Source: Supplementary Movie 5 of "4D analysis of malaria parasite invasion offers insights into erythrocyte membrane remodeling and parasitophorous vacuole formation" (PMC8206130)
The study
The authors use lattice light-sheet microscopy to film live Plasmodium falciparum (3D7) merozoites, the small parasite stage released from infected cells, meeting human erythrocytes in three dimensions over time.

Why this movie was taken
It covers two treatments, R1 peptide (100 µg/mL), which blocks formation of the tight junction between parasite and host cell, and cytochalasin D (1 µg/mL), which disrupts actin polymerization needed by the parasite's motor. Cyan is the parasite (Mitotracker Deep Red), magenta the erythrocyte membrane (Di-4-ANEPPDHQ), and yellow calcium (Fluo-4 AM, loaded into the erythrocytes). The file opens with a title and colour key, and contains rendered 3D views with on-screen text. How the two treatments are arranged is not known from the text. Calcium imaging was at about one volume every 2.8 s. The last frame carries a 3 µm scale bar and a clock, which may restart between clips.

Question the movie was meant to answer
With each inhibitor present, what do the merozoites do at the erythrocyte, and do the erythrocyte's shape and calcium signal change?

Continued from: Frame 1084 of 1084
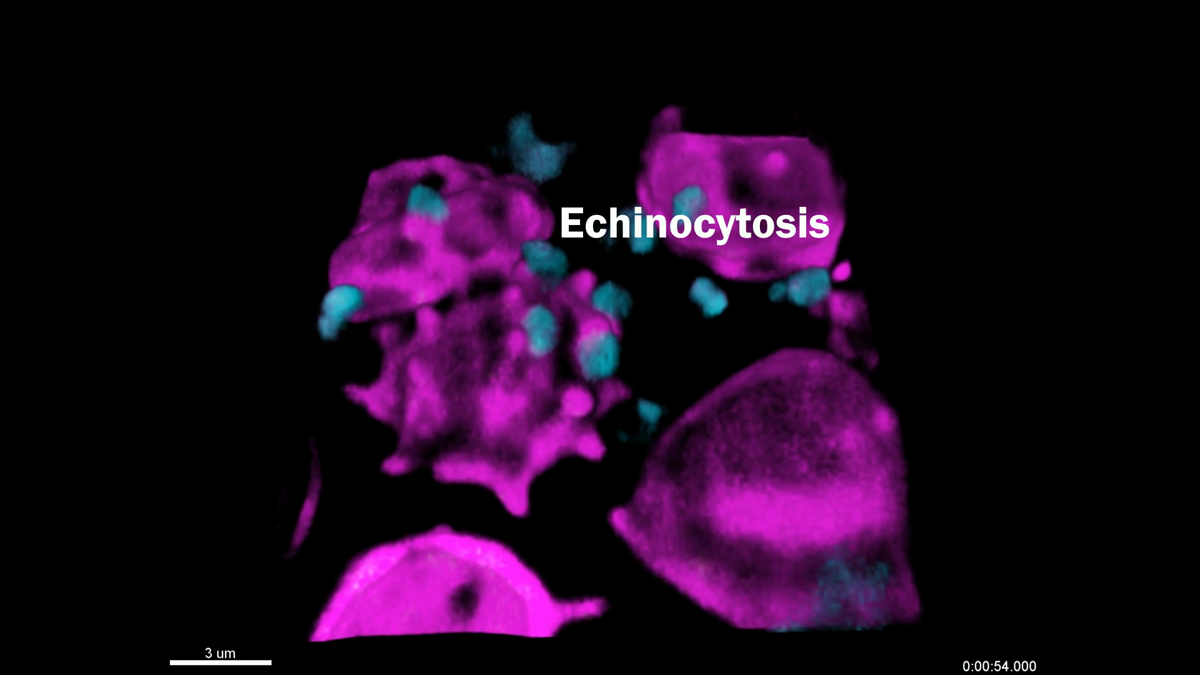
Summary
A merozoite normally attaches to an erythrocyte, engages it apically, forms the AMA1–RON2 junction and pulls itself inside with its actin–myosin motor. Here neither treatment produced a recognizable entry, yet the host still responded.

Under R1, a merozoite reached an erythrocyte's rim by about 50 s, and a Fluo-4 crescent appeared at the contact at 54.7 s, gone by 57.7 s. The parasite then pressed into a notch, and from 64.6 s its signal lay within the host outline without clear progress. A second merozoite showed a crescent on another erythrocyte at 64–66 s. The attempted-entry host and an adjoining neighbour crenated between about 99 and 125 s and stayed spiky to 178 s; the neighbour showed no visible pulse. The cell with the second crescent puckered only from about 145 s. The attempting merozoite ended at the rim, so its pocket probably reopened.

In the cytochalasin D clip, a clumped brood dispersed at about 18–22 s. A Fluo-4 spot appeared beside a rim merozoite at 27.1 s, fell steeply within about a second and lingered faintly until about 33.5 s. The host scalloped from 48–50 s and was spiky by 54 s, with the parasite still at its rim.

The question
The movie answers partly. With each inhibitor, merozoites attach, and some stay on the erythrocyte without evident entry while others leave. Under R1, one deeply deforms its host (frame 382); under cytochalasin D, comparable denting was not clear, only a brief fold and uneven margin as merozoites gathered.

In both, calcium rises briefly at the contact (frame 262 for R1; between frames 862 and 1000 for cytochalasin D), with no visible cell-wide rise. Erythrocytes later crenate (frames 610–721 and 1051–1084). These responses probably need neither a normal junction nor motor force, as earlier filming also found (PMC4344246).

The limits are few cells, no untreated cells in this movie, uncertain depth, incomplete inhibition that cannot be excluded, and clips ending before recovery.

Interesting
Spiking followed the calcium pulse by about 60 s in the attempted-entry R1 host, and puckering by about 80 s in the second R1 cell. Under cytochalasin D crenation took only 20–27 s. In a companion movie of ordinary invasion, the host turned angular about 37–45 s after its pulse. Earlier work found similar contact-to-crenation times with and without cytochalasin D (PMC4344246), so chance or host condition may explain the spread better than motor force. Confidence is low; timing many events under each treatment would test this.

Under R1, the merozoite's pocket appeared to form and then reopen. Adhesins or the motor may wrap the membrane, while the junction prevents its recoil. Confidence is moderate, because overlap could mimic a pocket. Orthogonal sections, and R1 combined with cytochalasin D, would show whether a pocket forms and whether it needs force.

The visible pulse and crenation were loosely matched under R1: one cell crenated with no visible pulse, another only long after one. The pulse may mark opening of the host membrane and rhoptry discharge rather than cause the shape change. Buffering erythrocyte calcium did not prevent crenation in other work, although removing external calcium did (PMC4344246). Confidence is moderate, because volumes about 2.8 s apart can miss a pulse. A fluorescent rhoptry protein, or parasites with conditional loss of secretion, could link discharge to crenation cell by cell.

